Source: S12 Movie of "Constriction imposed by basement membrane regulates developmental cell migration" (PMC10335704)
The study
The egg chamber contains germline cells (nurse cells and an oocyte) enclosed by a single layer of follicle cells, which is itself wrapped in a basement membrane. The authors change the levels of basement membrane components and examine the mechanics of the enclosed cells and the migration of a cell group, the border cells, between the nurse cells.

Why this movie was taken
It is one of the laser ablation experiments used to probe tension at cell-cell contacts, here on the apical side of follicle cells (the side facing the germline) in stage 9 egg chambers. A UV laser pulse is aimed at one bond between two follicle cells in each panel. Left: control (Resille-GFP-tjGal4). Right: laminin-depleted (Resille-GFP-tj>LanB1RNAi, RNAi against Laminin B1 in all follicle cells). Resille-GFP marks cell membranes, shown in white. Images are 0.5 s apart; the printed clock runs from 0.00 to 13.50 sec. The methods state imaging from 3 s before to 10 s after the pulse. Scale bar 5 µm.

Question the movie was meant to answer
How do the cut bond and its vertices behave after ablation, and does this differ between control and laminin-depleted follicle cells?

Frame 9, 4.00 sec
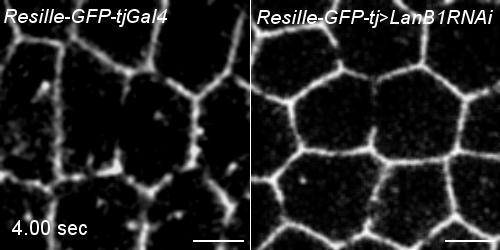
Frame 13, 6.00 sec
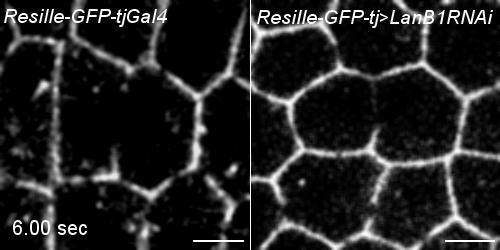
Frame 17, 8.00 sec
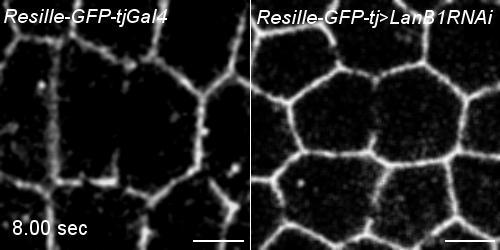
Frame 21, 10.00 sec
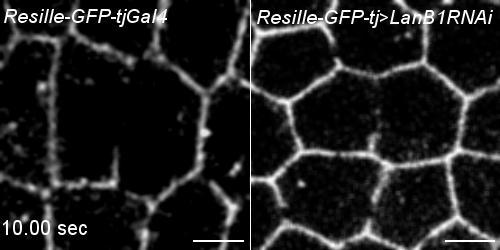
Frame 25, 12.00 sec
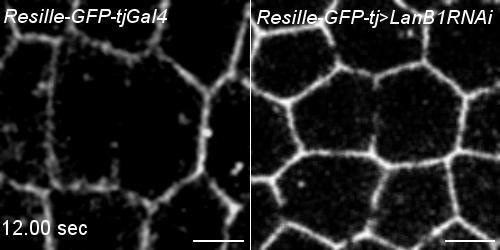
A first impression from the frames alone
Cutting one bond lets both control apices expand in every direction, with internal puncta moving further than the walls. Seen: the side walls move apart across the bond axis by about 2 µm, and small Resille-GFP puncta inside the cells move away from the cut further than the walls behind them. The depleted pair barely widens. Established: in other epithelia medial-apical actomyosin contributes to recoil after a junction is cut. Inference: loss of line tension along one bond should mainly separate its two vertices, so the pulse may also have released a medial apical network whose load depends on laminin. A wider wound could do the same.

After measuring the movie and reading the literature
Cutting one cell contact widens the neighbourhood
In the one control cut shown, severing the contact between two follicle cells makes both cells spread in all directions, with features near the cut moving furthest; smaller spreading occurs in the laminin-depleted pair and on the basal side, so it is probably ordinary release of tension in a stretched sheet, although a local change of depth was not ruled out.

Limits first. There is one cut per condition, no depth images and no myosin or actin label, so neither the released layer nor the role of laminin can be tested here.

What is seen: after the cut, the two control follicle cells do more than lengthen along the severed bond. Their outer side walls part by 2.1 µm, a 16% widening against a pre-cut scatter under 0.04 µm, while the vertices part by 5.0 µm. Both internal dots that could be followed to the end went further than the wall behind them: 3.1 µm against 1.2 µm on the right, about 2 µm against 0.9 µm on the left.

Across 15 wall and vertex features the movement falls with distance from the cut, with an exponent near 1.3, close to that of a stretched sheet around a hole. Dots near the wound would then naturally outrun walls. The fit predicts the right dot's movement, but loosely (19-56 px, observed 30), and it fails for a dot in the left neighbour (5 px observed, 8-12 predicted). The decay was not established in the basal panels.

A depth change is a serious rival. Walls around the control wound dim by 42% and 20%, while a distant region keeps its brightness and the depleted walls do not dim. Widening begins within frames 8-10, before this dimming, so focus does not explain the start; it may inflate the later part. Cytoplasmic flow could also carry the dots.

The laminin link is weak. The depleted apical pair also widens, by 0.4 µm, and both basal pairs by just under 1 µm: 4 of 4 panels widen. Widening relative to lengthening is 0.42, 0.27, 0.22 and 0.43 in apical control, apical depleted, basal control and basal depleted, with no genotype order. The control is also atypical: 5 µm against a plotted mean of about 1.9 µm at 10 s (Fig 5J). A larger wound in this cell would give much of the contrast.

The cut bar in Fig 5H reaches into both cells, so cortex beside the junction may have been cut directly; this is inference. Figs 4, 5 and 6 plot vertex measures only, and the three response documents add a reviewer's question about medial regions but no measurement. In Xenopus, apical-surface tension, its effect on junction recoil, and local expansion after medial cuts are already published (PMC6424563). What remains new is a follicle-cell example, from one control cut. Side-wall measurements in the authors' 15 or so cuts per genotype, with z-stacks and mid-apex cuts, would decide.

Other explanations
1. Focal shift, doming or tilt of the wounded area, as main cause (about 20%, raised after the check; a part contribution is likely). For: only the structures around the wound dim (left wall -42%, right -20%; far region unchanged), and only in the control panel. Against: widening starts in frames 8-10, before the walls dim (128 and 187 in frames 8-10 against 128 and 184 before; dimming from frames 11-16), and wall width hardly changes. The early part is therefore hard to explain by focus; the late part is not protected. 
2. Cytoplasmic flow, pressure or nurse-cell bulging carrying free puncta and walls (about 15%). Puncta cannot be assigned to cortex or cytoplasm. In S11 control the diffuse signal of the cut cells drops 25-38% at the pulse against 8-12% in neighbours, compatible with local bleaching or leakage; the apical control background is clipped to near zero, so leakage cannot be judged. 
3. Line tension alone with mechanical coupling (about 10%). For: vertices jump at once (8 px at frame 8, walls 2 px). Against: on simple expectation flanks should stay or move inward; they move outward. 
4. Modifier, not exclusive: an unusually large or deep wound in this control (about 50%). For: 5.0 µm opening against a plotted control mean of about 1.9 µm, SD bar to about 3.2 µm, at 10 s (Fig 5J); slow relaxation (vertices tau 5.8 s, walls 12.4 s, against about 2 s in apical RNAi). Against: stated pulse settings are one set for follicle cells and the initial speed, about 1.6 µm/s, lies within Fig 5I's spread. My vertex distance may also differ from theirs in how vertices were picked.

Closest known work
Nearest opened: PMC6424563 (passages), Xenopus: tension stored across the apical surface, junction recoil depends on the medial-apical network, perpendicular separation after junction cuts, local and tissue strain maps after medial-apical cuts. Same idea; differs in organism, in changing anillin and not basement membrane, and in scoring membrane splaying after junction cuts. PMC7263567 (passages), Drosophila follicle cells, Resille-GFP, similar basal UV bond cuts in integrin mutants; vertex displacement and velocity in the passages read. PMC10335704 is the source. Balaji et al. 2019 was not found in the search; known only through the authors' reply. PMC3997421 and PMC3174941 seen as search results only. What is left as new: the outward wall motion and its fall with distance after a bond cut in follicle cells, in one apical control cut.

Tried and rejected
Uniform drift or zoom: rejected, displacement falls with distance. Widening unique to apical control: rejected, 4 of 4 follicle-cell panels widen. Genotype difference in isotropy of recoil: not supported (0.42, 0.27, 0.22, 0.43). Puncta-free fit as a sharp test of the puncta: inconclusive, 90% range 19-56 px. Upper-left punctum against the fit: not comparable, tracked from frame 11 only. General bleaching as cause of the dimming: rejected, far region stable. Basal distance fits: uninformative. Lost tracks (lower-left punctum after about frame 17, two puncta below the pair) were not used as end points. Puncta between genotypes: not testable.

